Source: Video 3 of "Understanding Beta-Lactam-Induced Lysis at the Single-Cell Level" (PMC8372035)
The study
The authors film individual E. coli cells treated with cephalexin, a beta-lactam that blocks cell wall synthesis enzymes, including one needed for division. They combine this with a mechanical model and ask whether turgor pressure, mechanosensitive channels and cell shape affect how cells respond.

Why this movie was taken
It belongs to the turgor pressure experiments. A representative wild-type cell (strain MG1655) is in a microfluidic chamber at 37°C. Cells first receive LB medium with cephalexin (50 µg/mL); the flow is later switched to the same medium plus 250 mM sorbitol, which raises external osmolarity. The moment of the switch is not marked. There is no fluorescent marker: this is a single-panel, greyscale transmitted-light view (apparently phase contrast), with cells dark. Other cells may enter the field. Field about 13 x 13 µm, scale bar 2 µm. The clock (hours:minutes:seconds) runs from 00:00:00 to 01:13:04. The stated interval is 1 s, but many consecutive frames in the file are identical.

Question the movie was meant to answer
What happens to the shape and integrity of a cephalexin-treated cell when external osmolarity is raised, and over what time?

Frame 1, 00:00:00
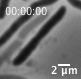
The subject is an E. coli filament whose shape depends on a balance of forces. Solutes in the cytoplasm draw in water, and the resulting turgor pushes the inner membrane against the peptidoglycan wall, with the stiff outer membrane sharing the load. Growth requires cutting and re-stitching this mesh. Cephalexin mainly inhibits PBP3 (FtsI), the septal transpeptidase, so cells elongate without dividing. In earlier work, such cells weaken at failed division sites, where the inner membrane can bulge through a wall defect before lysis. Adding sorbitol will lower the osmotic difference across the envelope, testing how far turgor drives that failure.

The central cell is already a filament about 12 µm long, several times the usual length in LB, so division has probably been blocked for some time before the clock starts. It remains uniformly dark, meaning its dense cytoplasm is retained, and no bulge is visible. A slight narrowing near mid-cell may be a stalled division site, a candidate weak point. Beside it lie pale, rod-shaped bodies that are probably ghosts, lysed cells that lost their cytoplasm but kept their wall, although defocus could contribute. Nothing yet indicates that the sorbitol has arrived.

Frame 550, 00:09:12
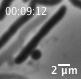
The cell's wall has now failed locally, and turgor is pushing membrane and cytoplasm out through the defect. A small side bud is present by about 3 minutes and swells quickly into a nearly round bulge, about 1.1 µm across at 4.5 minutes and 1.6 µm at 9 minutes, with growth slowing. The round form and narrow neck suggest inner membrane no longer shaped by peptidoglycan, and the dark contents show that it still holds dense cytoplasm.

The rod becomes slimmer and slightly shorter as the bulge fills, so cytoplasm is probably flowing into it while the stretched wall relaxes. That shared loss of tension could explain the slowing.

The bulge opens roughly a quarter-length from one pole, not at the mid-cell narrowing I proposed. Quarter positions are common division sites in filaments, so a stalled septum remains plausible. Sorbitol could also contribute to the shrinkage, but gradual shrinkage alongside bulge growth does not require it.

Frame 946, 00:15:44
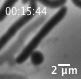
The bulge is still taking up cytoplasm and has not lysed. It has grown from about 1.6 to 2.1 µm across, roughly doubling its volume, without a jump. The rod thins by only about 1% and shortens by about 2%, with its pole near the bulge drawing in, so contents are probably still moving through the neck. That loss, roughly 0.6 µm³, covers only about a quarter of the bulge's 2.3 µm³ gain. Continued synthesis and water entry must supply the rest, and because the bulge stays equally dark, new cytoplasm probably keeps pace with the water.

A bilayer tears after stretching only a few percent, so the bulge must also gain membrane, by flow from the rod, new lipid synthesis or both. It stays dark and attached, suggesting its membrane has not ruptured.

One correction: the diameter slows, but volume gain is fairly steady at about 0.3–0.4 µm³ per minute, so falling wall tension need not be limiting growth.

Sorbitol should pull water out quickly and shrink rod and bulge together. The bulge instead keeps expanding, so this interval shows no sign of the shift.

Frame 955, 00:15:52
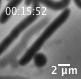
The cell did not visibly change in these 8 seconds. The rod keeps its length and width, and the bulge stays about 2.1 µm across, dark and attached. At its recent rate of filling, the bulge would gain only about 1% in volume, too little to resolve, so this does not show that growth has stopped.

The filament, its neighbours and the ghosts all shift together by roughly 0.7 µm, which points to movement of the stage or chamber rather than of the cells. A disturbance while the medium was being switched is one possible cause, but the shift alone cannot show that sorbitol has arrived. In *E. coli*, a sudden rise in osmolarity shrinks the cell within a few seconds (PMC3325977). Rod and bulge show no such shrinkage, so no full 250 mM step reached them in these seconds. Sorbitol that arrives gradually, or that was already present, would leave no such mark.

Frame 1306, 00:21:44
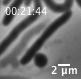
The bulge has almost stopped filling. It gains at most about 0.1 µm in diameter in six minutes, perhaps 10% in volume, after roughly doubling its volume in the earlier six and a half. Filling slows between about 16 and 19 minutes, soon after the whole field shifted, and the rod stops shortening by about 19 minutes. The steady filling I described has therefore not continued, so falling wall tension may be limiting it after all. The driving pressure may be nearly spent, or membrane supply may be short. A drop in turgor from gradually arriving sorbitol would also fit this timing, but neither rod nor bulge shrinks abruptly, and one coincidence cannot settle it. Both stay dark, so the envelope probably still holds its cytoplasm.

Meanwhile the rod gradually bows along its far half. A looped neighbouring filament advances against the pole away from the bulge, and other neighbours also shift or curve. Probably these filaments are still elongating, since cephalexin spares much of the side-wall synthesis, and are pushing on one another. Turgor helps stiffen a rod, so a partly depressurised cell may bend more easily, but pushing alone could explain the curve.

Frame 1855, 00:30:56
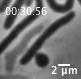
The cell has reached a near-steady state: its bulge keeps the cytoplasm without bursting, while its rod continues to bow. The bulge gains at most about 0.1 µm in diameter, close to the measurement limit, so pressure and membrane supply are probably nearly balanced. It becomes slightly less round, tapering toward the neck. A taut membrane rounds up, so its tension may have eased, although pull from the bending rod could also distort it.

The pole away from the bulge moves about 0.7 µm, mostly sideways as the rod bends, and the rod's contour lengthens by about 2%. This small gain suggests that side-wall growth may continue despite the wall defect. A neighbouring pole also advances about 0.7 µm, through growth or pushing.

A ghost's pale end swings into a new position by 23 minutes and stays there, as expected of a limp envelope without turgor. Changed flow could move it, but neither rod nor bulge shrinks abruptly, so sorbitol's arrival remains unproven.

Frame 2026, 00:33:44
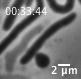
The cell is still intact and slowly deforming, with no sign of an osmotic shock. Its bulge stays dark and extends about 0.1 µm farther from the rod while keeping its taper toward the neck. That is near the measurement limit but builds gradually, so some cytoplasm and membrane probably still enter, and the steady state I described may really be very slow filling.

The pole nearer the bulge stays in place, while the far half bows further as its tip moves about 0.2 µm sideways and outward. The looped neighbour advances toward that half by a similar amount, which supports pushing as the main cause of bending. Any gain in rod length is too small to resolve.

Another neighbour's pole advances about 0.25 µm, close to its earlier pace. If this is growth, it argues against a full sorbitol step, which in *E. coli* would be expected to shrink intact cells within seconds and briefly check their elongation; passive pushing makes this test less certain.

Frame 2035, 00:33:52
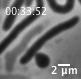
The cell's far half has swung about 0.9 µm away from the looped neighbour in at most 8 seconds, while the bulge and nearby pole stay put. The rod's contour length and width are unchanged within measurement limits, so it bent rather than grew or shrank. This is far faster than the earlier bowing, and the loop barely advances while the gap between them widens. I credited pushing as the main cause of bending; steady growth of that neighbour cannot explain this step.

Probably a fluid pulse bent the rod about its more firmly held end, since a ghost's end also shifts slightly the same way. A medium switch could cause this, as could sudden release from a surface contact.

Sorbitol reaching the cell in full should shrink the bulge to roughly 1.9 µm if its turgor is low, but it remains about 2.3 µm across and dark. The envelope therefore appears intact, and osmotic water loss is not yet visible.

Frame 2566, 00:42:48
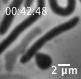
The cell is putting volume into its bulge again, so the bulge has neither settled nor lysed. Over nine minutes it widens gradually from about 2.3 to 2.6 µm, roughly a one-third gain in volume, and stays dark. My steady-state reading at 31 minutes was therefore only a pause or slow phase.

The rod shortens and thins by about 2% each, so it is probably still sending cytoplasm through the neck. That loss covers only about a third of the bulge's gain, so new synthesis and water probably supply the rest. The bulge lengthens into a teardrop with nearly straight flanks toward the neck. A uniformly tense, wall-free membrane would round up, so outer membrane or wall remnants may constrain that side.

The rod keeps its new bend, so the earlier swing was a lasting displacement. A neighbouring pole advances about 0.9 µm, near its previous pace, and the looped filament also moves closer. Steady advance and bulge expansion, without shrinkage, argue that turgor persists and that no full sorbitol step arrives in this interval. They do not exclude earlier exposure, because *E. coli* recovers much of its volume within about 20 minutes of such a shock (PMC3325977).

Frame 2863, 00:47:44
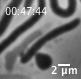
The bulge is still filling, but more slowly. It gains about 0.06–0.09 µm in diameter in five minutes, perhaps 8–10% in volume, whereas its recent pace would have added roughly 0.15 µm. It stays dark and attached to the rod, so the envelope still holds its cytoplasm and filling is probably limited by membrane supply or by fading pressure. The rod keeps thinning slightly, as expected if it still supplies part of that volume.

The rod's far pole drifts about 0.3 µm away from the looped neighbour, which advances by a similar amount. This slow, matched motion fits pushing by growing filaments, unlike the earlier jump. Another neighbour's pole advances about 0.5 µm, close to its previous pace, and the ghost shifts and narrows between its neighbours, as a limp envelope would. There is still no shrinkage to signal full sorbitol shock.

From about 47 minutes, a small dark knob lies against the near pole, on the side facing the ghost and away from the bulge. It may be a second bud where the wall is weakening, but a fold of the ghost or attached debris could look the same; growth over the next minutes would favour a bud.

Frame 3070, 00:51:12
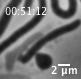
The cell may be opening a second wall defect at its near pole. The knob there changes little until about 50.5 minutes, then within 40 seconds becomes broader, darker and more blunt, and lies about 0.5 µm closer to the pole's tip. The enlargement favours a new bud, in which case turgor is still high enough to push membrane out through weakened wall. But a bud should grow from a fixed opening, and this structure also appears to shift, so a ghost fold or debris swinging around the pole remains possible.

The first bulge now truly pauses: it stays dark and about 2.6–2.7 µm across, with no measurable gain in these three and a half minutes. If the knob is a bud, it holds too little volume to drain the bulge noticeably.

The looped neighbour advances another 0.25 µm and the rod's far pole moves away by a similar amount, consistent with continued pushing. The limp ghost's end also shifts toward the rod. No intact filament shrinks, so full sorbitol shock is still not evident.

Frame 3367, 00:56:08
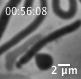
Two neighbouring filaments are now losing cytoplasm. The filament next to the ghost and the looped filament pale slightly from about 55 minutes, then sharply from 55.7 minutes, and look perhaps slightly narrower, as expected if their envelopes leak and turgor falls. At 56.1 minutes they remain darker than the ghost, so the loss is still partial. Their simultaneous change could mean they are parts of one filament joined outside the field. The bulged cell and another neighbour stay dark, so defocus or a uniform change in medium is unlikely to explain it.

The bulged cell itself remains intact but ends its pause with a brief swelling step. Within about a minute from 54.3 minutes its bulge widens by about 0.15 µm, a 15–20% gain in volume, and pales slightly, then stops. Water entry probably contributes, and that is the opposite of a sorbitol response. The step comes about a minute before the neighbours pale, so a shared disturbance of the medium is possible, but nothing here reports it.

The polar knob swings about 1 µm around the pole by 52 minutes, then stays beyond the tip, with a thin gap that later closes. This weakens my bud interpretation: a tethered vesicle or attached debris fits better, though a bud on a flexible neck remains possible.

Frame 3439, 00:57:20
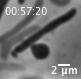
The bulged cell's wall appears to recoil elastically: between 57:12 and 57:20 its bowed rod straightens, with the middle moving about 0.5 µm relative to the ends. Growth cannot remodel a wall that fast, so some of the bend was probably stored elastic strain, freed by fluid motion or loss of a contact. This corrects my view that the bend was a lasting displacement.

All the cells shift together by nearly 2 µm in the same step, so the chamber or stage was disturbed. A medium switch could do this, but the bulge stays dark and about 2.7 µm across. Its slight rounding is not clear water loss, so sorbitol action remains unproven.

The filament beside the ghost and the looped filament have by now lost most of their contrast, to a similar degree. Most of this comes before the jump, with the steepest fall around 56.0–56.3 minutes, so the jump did not cause it. By 57:20 the filament beside the ghost is almost as pale as the ghost itself, so it has probably lost most of its cytoplasm, as in lysis. The bulged cell and another neighbour keep their contrast, so the bulged cell's envelope appears sealed.

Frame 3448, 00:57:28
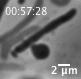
The cell did not visibly change in these 8 seconds, so the recoil was a brief step that has already ended. The rod holds its straightened shape, length and width, as expected of an elastic wall that has settled into a new mechanical balance. The bulge stays dark and about the same size, still joined to the rod through its tapered side, so the envelope probably remains sealed. The knob beyond the near pole also stays in place.

The filament beside the ghost and the looped filament remain pale, so their contrast loss was not a momentary blur during the jump. Eight seconds cannot separate continued leakage from a lasting change in focus or medium.

If the jump had brought the full 250 mM sorbitol step to a bulge with little turgor, water loss should already have cut its diameter by roughly a tenth or more. No such shrinkage is visible, although slower mixing in the chamber could still be raising osmolarity gradually.

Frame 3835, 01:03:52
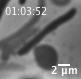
The bulge has entered a new phase: it is taking up water and diluting its contents. It is almost unchanged for the first minute, then swells fastest over the next two and more slowly after that, from about 2.7 to 4 µm across. That is roughly a threefold volume gain, more than the whole rod could supply, so cytoplasmic transfer alone no longer explains filling. The bulge pales as it grows, consistent with dilution, though protein loss or weaker phase contrast in a thicker body could contribute. The already pale looped neighbour does not change over these minutes, so focus is not the cause.

The rod slims and its near pole retracts about half a micrometre, so it probably also feeds the bulge cytoplasm and membrane. The rod pales modestly in the same first minutes but stays darker than the much thicker bulge, suggesting exchange through the neck that is real but limited. The polar knob fades and is no longer distinct by about 63 minutes, as a leaking vesicle or a bud drawn back into the pole might.

My view that the envelope was sealed now looks doubtful: small solutes may leak in while trapped macromolecules draw water. Still, the bulge has not burst. Swelling is opposite to the immediate shrinkage expected from sorbitol, although sorbitol leaking inward could permit it.

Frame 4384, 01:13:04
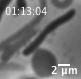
The bulge is still taking up water, but its swelling stalls without lysis. Its mean diameter rises from about 4.0 to 4.4 µm, roughly a one-third volume gain, nearly all by 68 to 69 minutes. At about 65.5 minutes its straight, tapered flank rounds out within 8 seconds with little change in volume, as if a wall or membrane remnant that held it had given way. Its outline then holds while its contents remain paler than the rod's, so water entry is probably balanced by membrane tension or limited by the remaining osmotic difference.

The rod's near pole retracts about 0.7 µm by 68 minutes and another 0.2 µm after the bulge has stalled, while its middle bends slightly. That segment holds less than 1 µm³, far less than the bulge's roughly 10 µm³ gain, so dilution by water remains the better explanation. The membrane it could release is also too small, so lipid must come from elsewhere.

No rapid shrinkage marks the sorbitol shift. But I leaned too heavily on that absence: gradual arrival, or arrival before filming, could have been missed, and reduced turgor could help explain the bulge surviving 70 minutes. Without the switch time, this cell on its own cannot prove that protection.

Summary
Cephalexin blocks septal wall synthesis, so the cell elongates without dividing while turgor keeps loading its envelope. The filament, 12–13 µm long, starts without a bulge. By about 2.5 minutes its wall has failed roughly a quarter-length from one pole, and a membrane-bound bulge grows there. The bulge reaches 1.6 µm at 9 minutes and 2.1 µm at 16 minutes, then almost stops until about 30 minutes. It fills slowly again to 48 minutes, pauses, takes a brief swelling step at 54.3 minutes and is about 2.7 µm across at 57 minutes. It stays dark while the rod slims and shortens. The rod's loss covers only about a third of the bulge's volume by then, so continued synthesis and water entry probably supply the rest.

After about 58.5 minutes the bulge swells to 4 µm by 64 minutes and 4.4 µm by 68–69 minutes, and pales; the rod pales less. The rod holds too little volume to explain this, so water entry probably dominates, perhaps because small solutes leak in. Swelling then stalls without lysis. Two neighbouring filaments pale from about 55 minutes, most steeply near 56 minutes, and look nearly like ghosts by 57 minutes, probably through loss of cytoplasm.

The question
The movie answers this only partly. It shows that a bulged, cephalexin-treated cell can keep its bulge for 70 minutes without visibly bursting. In the study's movie of a single treated cell with no sorbitol mentioned (Supplementary Movie 2), a bulge appears at 7:07, exceeds 1 µm within about 3 seconds and bursts at 8:33, and the rod pales within about 10 seconds. The difference fits the authors' description of the present cell as osmotically stabilised, although it compares only one cell with another, possibly mounted differently.

The movie does not show when sorbitol acted. Abrupt displacements at 15:52, 33:52 and 57:20 could mark medium switching, but none brings the shrinkage within seconds that *E. coli* shows after a sudden osmotic rise (PMC3325977). The bulge's slow growth from the start suggests that turgor could already have been reduced, and the slowing just after 15:52 would fit gradual arrival. If sorbitol arrived near 57 minutes, the later swelling shows that it did not stop expansion, and its inward leakage might even have permitted it. The switch time, and unshifted cells in the same chamber, are needed to decide.

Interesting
First, the envelope gains much surface. A spherical bulge going from 2.7 to 4.4 µm adds nearly 40 µm² in about 11 minutes, far beyond bilayer stretch. Lipid synthesis, stored folds or outer-membrane recruitment could supply it. I am fairly confident of the gain, but not the source; a shallow chamber could flatten the bulge and change the estimate. Labelled inner and outer membranes, three-dimensional imaging and cerulenin, which blocks fatty acid synthesis, would test this.

Second, the rod pales only modestly and stays darker than the diluted bulge. The neck may limit mixing, or the nucleoid and crowded cytoplasm may be retained in the rod; bulge thickness could also affect phase contrast. My confidence is moderate. Photobleaching cytoplasmic GFP, with a DNA stain, would measure exchange.

Third, slow filling gives way to rapid swelling, after a smaller step at 54.3 minutes and the paling of two neighbours. The membrane may become permeable to small solutes, or a change in the medium may affect all of them. My confidence is low to moderate. Propidium iodide, a small fluorescent tracer in the medium and mechanosensitive-channel mutants would date and identify the leak.

